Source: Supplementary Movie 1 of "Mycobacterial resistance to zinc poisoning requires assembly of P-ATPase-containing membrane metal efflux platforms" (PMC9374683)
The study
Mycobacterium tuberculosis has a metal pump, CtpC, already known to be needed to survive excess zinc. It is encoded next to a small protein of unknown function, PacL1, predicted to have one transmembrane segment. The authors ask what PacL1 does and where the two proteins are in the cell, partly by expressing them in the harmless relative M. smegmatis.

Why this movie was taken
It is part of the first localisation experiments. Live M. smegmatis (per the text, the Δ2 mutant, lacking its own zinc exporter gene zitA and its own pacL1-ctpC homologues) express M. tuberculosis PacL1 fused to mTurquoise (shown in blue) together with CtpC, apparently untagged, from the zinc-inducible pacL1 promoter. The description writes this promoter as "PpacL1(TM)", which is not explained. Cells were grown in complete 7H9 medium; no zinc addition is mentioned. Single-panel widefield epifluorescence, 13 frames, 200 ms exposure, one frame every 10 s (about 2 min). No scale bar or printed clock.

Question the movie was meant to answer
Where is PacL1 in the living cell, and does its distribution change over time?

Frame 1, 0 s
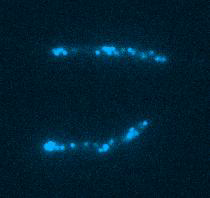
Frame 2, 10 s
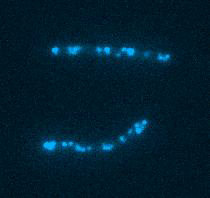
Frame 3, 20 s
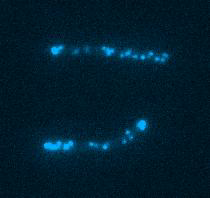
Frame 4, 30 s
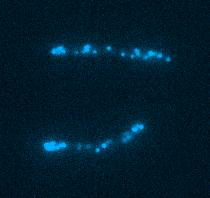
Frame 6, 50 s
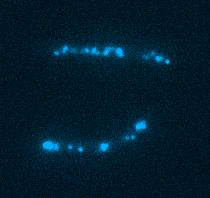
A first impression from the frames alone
One of four track ends holds a bright PacL1 cluster throughout while the others fill and empty. Seen: this end is bright in all 13 frames, and its outline varies from compact (80, 110 s) to extended (20, 60 s). Foci leave or join its inner side, as in the chain at 100 s. The upturned end and both upper ends lose and regain signal. Inference: a retained core may coexist with a mobile fraction, giving two mobility classes in one cell. Possible causes are old-pole or growing-pole identity, curvature or anionic-lipid preference, a polar scaffold, or a non-functional deposit. Mycobacterial poles differ in age and growth (established), so asymmetry between ends is plausible.

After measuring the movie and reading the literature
One cell end keeps its PacL1 cluster
In one of the four ends seen, a bright patch of the zinc-resistance protein PacL1 stays for two minutes while spots elsewhere rearrange, but the movie cannot show that its molecules are immobile; the paper already notes such bright polar spots, and a later study of the same protein family describes large immobile polar clusters beside small mobile ones.

PacL1 is a small membrane protein that gathers the zinc pump CtpC into spots. In this movie most spots rearrange between frames ten seconds apart. The first reader noticed that one end of the lower track stays bright, and proposed a retained core beside a mobile fraction.

The decisive test, whether molecules in the patch are immobile, cannot be run on this movie: there is no bleaching or photoconversion, frames are too sparse to track foci, and pole age is invisible. The nearest substitute came out mostly against a separate mobility class. When freely relocating spots are simulated with the observed mean distribution and display clipping, the end's total varies as little as in the movie (P 0.31-0.85 over nine settings). An earlier, poorly calibrated version had looked more favourable. Patterns within the end are uncorrelated from frame to frame.

What is seen is solid but small: 1 of 4 track ends, 13 of 13 frames. That end holds 17% of its track's signal with 10% variation, and its core is 1.8-2.5 times the track median. Shuffling positions never reproduced it. Unclipped light beyond the tip is also steady, and no simulated movie kept the core so high, although that figure depends on the model. Of the other three ends, one truly empties and two only fluctuate, so the contrast was overstated. Movies of CtpC and flotillin, 6 objects, show no such end, but neither shows tagged PacL1. A fixed preferred place of weaker kind appears in 5 of those 6, so fixed places as such are not special to this end.

The source paper already says that most cells have bright polar spots in addition to dynamic spots, thought to be over-expression aggregates because a weaker promoter strongly reduces them. Figure 3a shows very large polar balls, mostly one per cell; Supplementary Figure 4a shows a cell with both poles bright in a strain that resists zinc. Persistence is never measured. The movie's promoter label is unexplained.

The nearest known paper, a 2026 study of the same family, reports for PacL2 and CtpG large immobile clusters frequently at poles and small mobile ones elsewhere, with single-molecule tracking; the large ones may be non-functional.

Verdict: real observation; cause undecided. A small polar deposit is my best guess (about 50%), chiefly on outside evidence; a site that mobile foci often visit is close behind (about 40%). Left as new is only a two-minute PacL1 example at one end.

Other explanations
1) High-occupancy site, about 40%: mobile foci dwell more at this pole (curvature, lipids, scaffold), so it never looks empty; no separate mobility class. For: calibrated simulation, outline renewed every 10 s, residual correlation about 0. Against: core never as low as simulated movies allow (model-dependent); wide-window effective number highest. 2) Regulated pole-age or growing-pole localisation, about 5%: plausible in mycobacteria, pole age not visible. 3) Display clipping or bleaching as the whole cause, about 4%: clipping lowers apparent fluctuation, but shuffles and unclipped halo show a real fixed bright place. 4) Drift or focus, about 1%: tip moves only within 0-5 px and the upper track behaves differently in the same frames.

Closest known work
Nearest: PMC13043812 (EMBO J 2026, opened, passages read): M. smegmatis, large immobile clusters frequently at poles versus small mobile clusters (Movie EV1), sptPALM populations, large ones possibly non-functional. Same two-class pattern; differs in being PacL2-CtpG, with cadmium in at least some imaging. Left as new: only a two-minute PacL1 example at one end, with no mobility measurement. PMC9374683 (source, opened): bright polar PacL1 spots besides dynamic ones, persistence unmeasured. PMC13460109 (review, passage read): repeats the PacL2 populations. PMC6787098 (passages read): HspX sorts misfolded aggregates to the M. smegmatis pole. PMC5957405 (passages read): E. coli Tsr, stable old-pole cluster, exchanging new-pole cluster. PMC4123723 (not opened, abstract only): aggregating proteins go to poles.

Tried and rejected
First simulation undershot the end's mean share and seemed to favour a stable core; calibrating it removed most of that support. The shift null proves a fixed preferred place, not low mobility, and is positive in 5 of 6 objects in other movies. Residual-pattern correlation found no frozen structure, though clipping hides core structure. Effective-number ranking depends on window width. Foci not tracked: 10 s steps too long. Old versus new pole not assignable; whether the lower track is one or two cells is not resolved without phase images.

